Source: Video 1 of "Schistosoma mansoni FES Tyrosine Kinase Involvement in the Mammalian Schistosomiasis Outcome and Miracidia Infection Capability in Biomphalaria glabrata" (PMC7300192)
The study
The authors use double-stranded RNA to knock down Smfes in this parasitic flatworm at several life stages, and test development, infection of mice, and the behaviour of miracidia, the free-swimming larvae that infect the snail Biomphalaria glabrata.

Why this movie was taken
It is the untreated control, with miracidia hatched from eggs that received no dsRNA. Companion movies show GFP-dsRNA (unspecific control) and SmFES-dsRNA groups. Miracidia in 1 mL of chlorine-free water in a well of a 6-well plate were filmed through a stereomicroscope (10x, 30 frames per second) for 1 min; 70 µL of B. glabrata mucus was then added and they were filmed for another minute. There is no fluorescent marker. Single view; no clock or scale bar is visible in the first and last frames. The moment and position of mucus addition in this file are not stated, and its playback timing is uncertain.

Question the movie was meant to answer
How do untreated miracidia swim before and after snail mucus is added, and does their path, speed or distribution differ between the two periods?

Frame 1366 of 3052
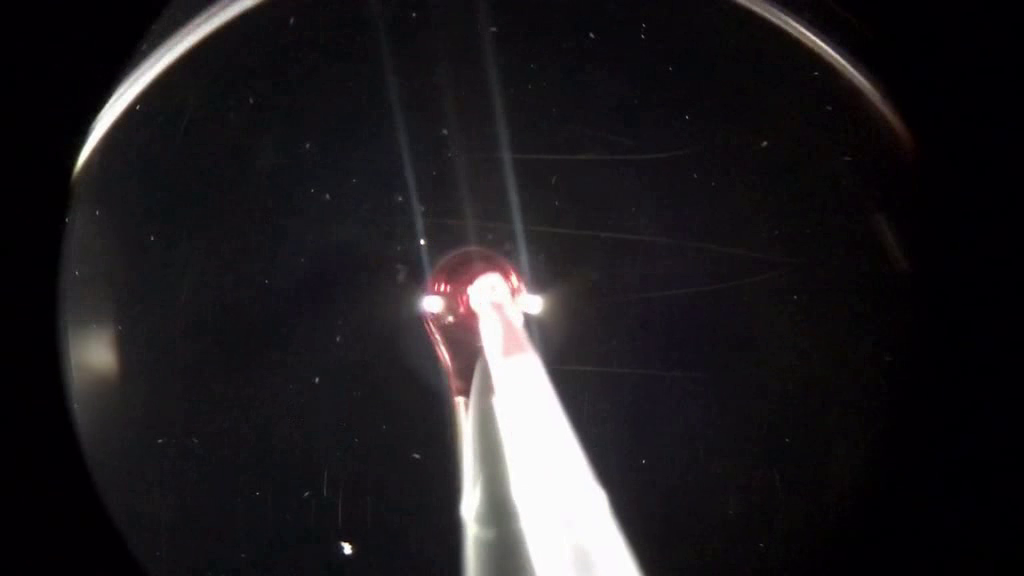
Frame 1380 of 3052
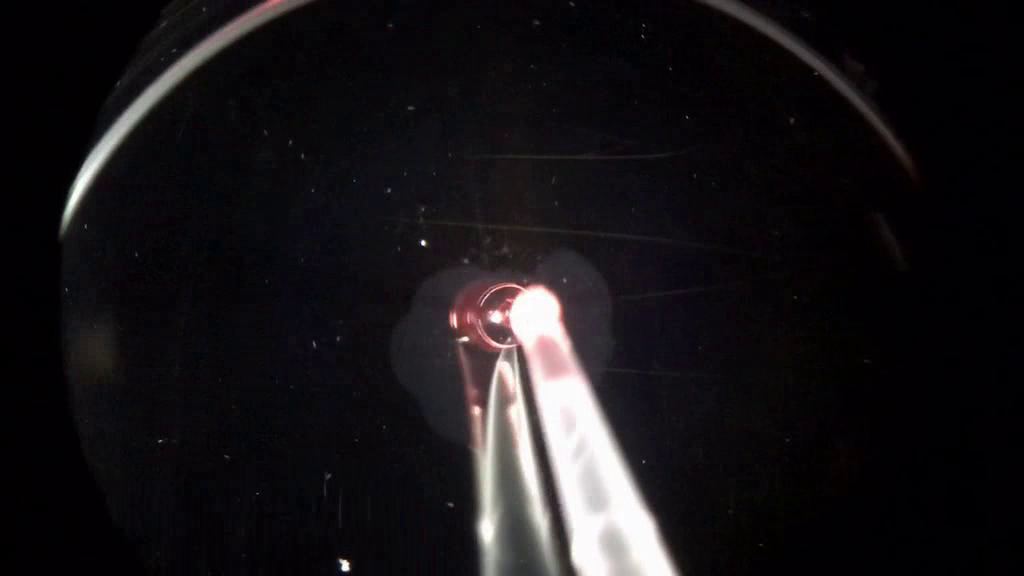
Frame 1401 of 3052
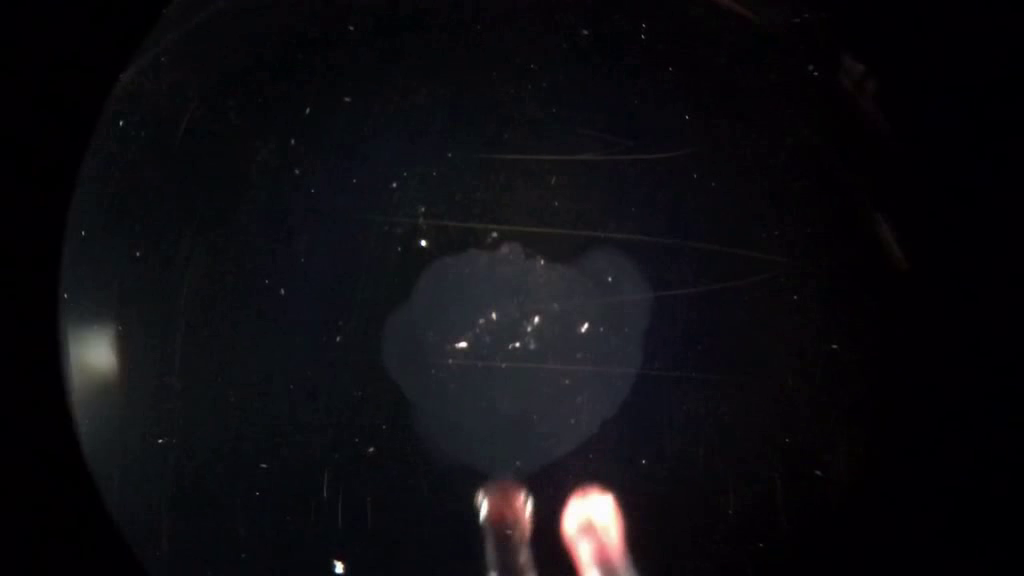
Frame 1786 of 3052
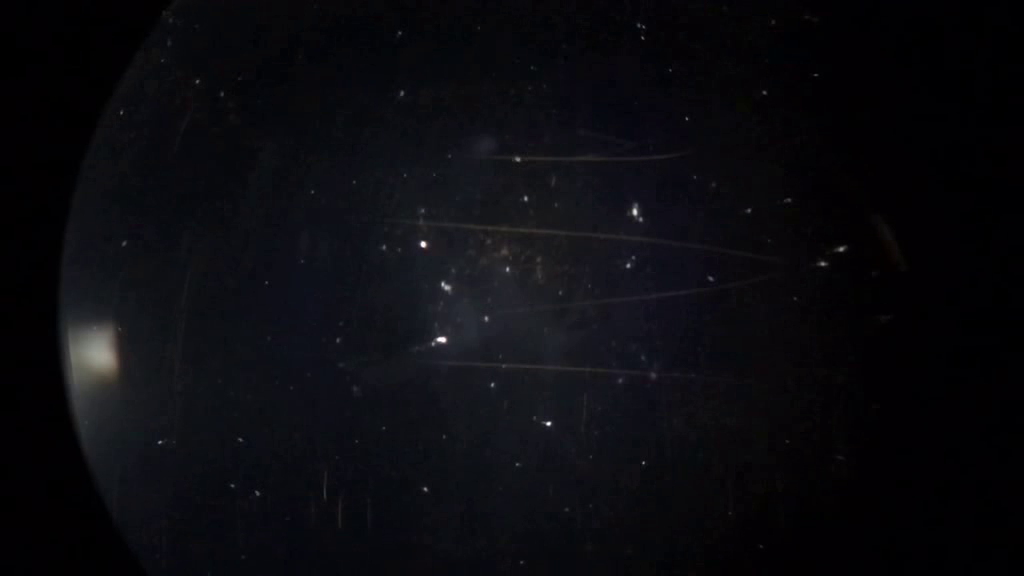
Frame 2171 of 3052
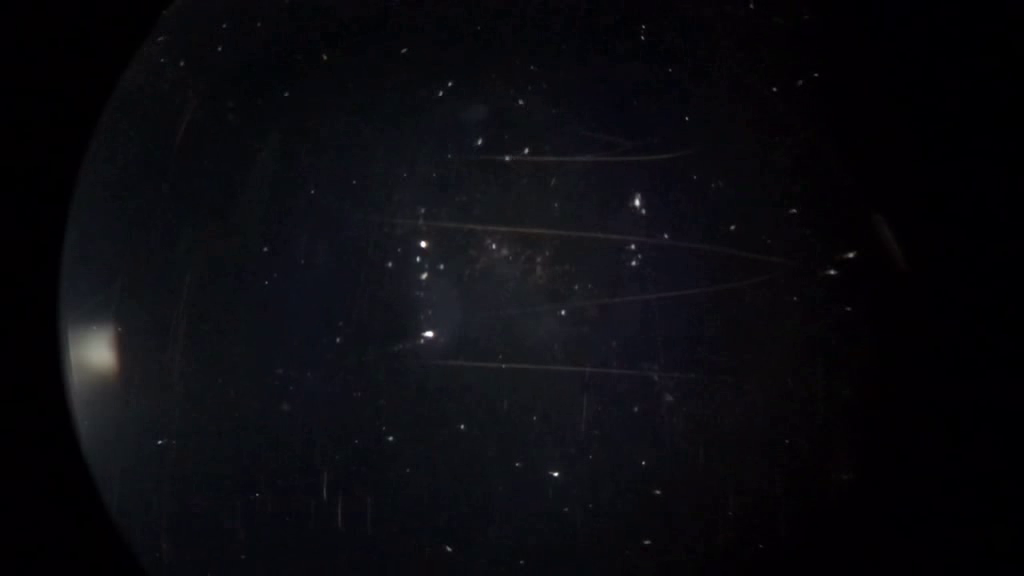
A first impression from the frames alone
The turning response spreads much faster than a dissolved cue could diffuse. Seen: the drop touches at about frame 1357. Larvae near the patch turn sharply from about frames 1450-1550, and more outer larvae turn often by frame 2171. At the uncertain 25 frames per second, onset near the patch is about 4-8 s after contact. Established: small peptides diffuse only about a tenth of a millimetre in such times. Inference: moving liquid must deliver the cue, through the added volume, surface spreading or stirring, so onset should follow flow rather than a smooth diffusive gradient. Many larvae may meet sharp edges or streaks of cue.

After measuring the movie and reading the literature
Moving liquid, not diffusion, spreads the snail mucus
When snail mucus is dropped into the dish, liquid flow carries it millimetres within seconds; in one movie the larvae near the drop turn sharply before those farther out, but whether the flow causes that order is untested.

Snail mucus makes miracidia turn often and stay near it. The first reader saw turning within seconds, too soon for diffusion, and inferred that flow delivers the cue. The tests this needs most, a water-only drop and a tracer of the dissolved cue, do not exist here. The available substitute, visible cloudiness, does not match the early turns: none of 11 turning windows at 230-330 px lay in visible haze during frames 50-200 after contact.

What is secure is that flow moves the mucus. The drop touches near frame 1357 and is a patch about 120 px in radius some 45 frames later, about 5 mm if the visible circle is a standard well. In the main movie 41 of 41 slow straight tracks then head outward, against 3 of 5 before, at up to roughly 1 mm/s. A small peptide would diffuse 0.05-0.10 mm in 2-8 s. Mucus also spreads fast in 2 of 2 companion movies, although slow specks there show no clear outward drift: 3 of 10 and 13 of 20.

The turning order is seen in the main movie only. Before mucus, 8 of 77 inner tracks turned sharply, and 0 of 9 while the pipette hung overhead. At 50-150 frames after contact it was 7 of 16 inner against 0 of 7 outer; at 300-450 frames, 8 of 9 against 1 of 13. By 900 frames all zones were alike. The middle interval was weaker (p=0.11), p values are uncorrected, and 0 of 2 companion movies show the order. Onset near the patch is partly earlier than the reader's 4-8 s.

The cause of this order is untested. Cue may run ahead of the visible mucus, or larvae may turn at its border, as published. Larvae swim at about 3 mm/s, so they can meet the mucus and carry the response outward themselves. The disturbance may also matter. Sharp streaks as triggers cannot be judged.

The source paper's Figure 8, text passages and supplement legends report attraction, circling and slowing, with no onset map or flow found. The nearest work, Wang and colleagues, expected some diffusion during the minute. What is left as new is a caution: the drop stirs the dish. Just after it, fast objects head outward in Movies 2 and 3 (6 of 7 and 13 of 14), but not in the main movie at that time (5 of 15). A dyed drop with and without mucus would settle it.

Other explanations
1) Larvae carry the response outward: they swim 2.9-3.5 mm/s, can meet the patch, and may keep turning after leaving. Needs larvae followed from patch to first turn; identities cannot be followed here. For: fast enough; early outer turning windows lie outside visible haze (0 of 11 at 230-330 px). ~0.45 as a contributor.
2) Mechanical or surface disturbance from the drop. Needs a water-only drop; none exists. For: early turning does not match haze. Against: flow slows by ~450 frames while turning persists to the end; mucus response is published (PMC6358113). ~0.2 as cause of the earliest turns.
3) Pipette shadow or light. Against: 0 of 9 inner tracks and 0 of 4 at 300-380 px turned while it hung overhead. ~0.04.
4) Tracking error from debris or link switches, or chance in small counts. Against: visible in unlinked projections and kept after debris removal. For: no repeat in 0 of 2 other movies; frames 150-300 p=0.11. ~0.2 for the ordering.
5) Pure diffusion from the drop: 0.05-0.10 mm against ~5 mm. <0.01.
6) Sharp streaks or edges trigger turns: streaks are visible in Movies 2-3, but turn-haze agreement is inconsistent across bins and movies (AUC 0.15-0.85). Cannot tell.

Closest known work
Nearest: PMC6358113 (Wang 2019, opened, passages read), the assay's source: test solution put at the centre of a dish, slower and more tortuous swimming, some diffusion expected over 1 min, non-specific peptide addition tested. Same assay and response. Left as new: flow visible in such an assay, and an inner-before-outer onset in one movie. PMC12704881 (2025, opened, passages read): turning in gradients only, more on leaving the cue border; dye-tracked gradients pre-diffused 1 h, and expanding gradients without pre-diffusion. Differs in using agarose-cast gradients. PMC7369018 (opened; no match for flow or diffusion terms). PMC7961330 (abstract only): a spreading drop carries solute by surface-tension flow, no larvae. Searches found no paper measuring drop-driven flow in a miracidium assay.

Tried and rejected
Raw turning fractions mixed larvae with mucus specks, so slow straight radial tracks were removed. An apparent finding that early turns lie in less haze than straight paths (AUC 0.27) weakened to no clear difference once debris was removed (0.37, 0.22-0.53), and is dropped. Outward counts that could repeat a track between zones were replaced by unique tracks. Slow specks as flow markers failed in Movies 2-3 (3 of 10; 13 of 20). Late haze in the main movie was not used because the view shifts at frames ~2160-2340. Outermost-zone turning before contact is dominated by the wall.

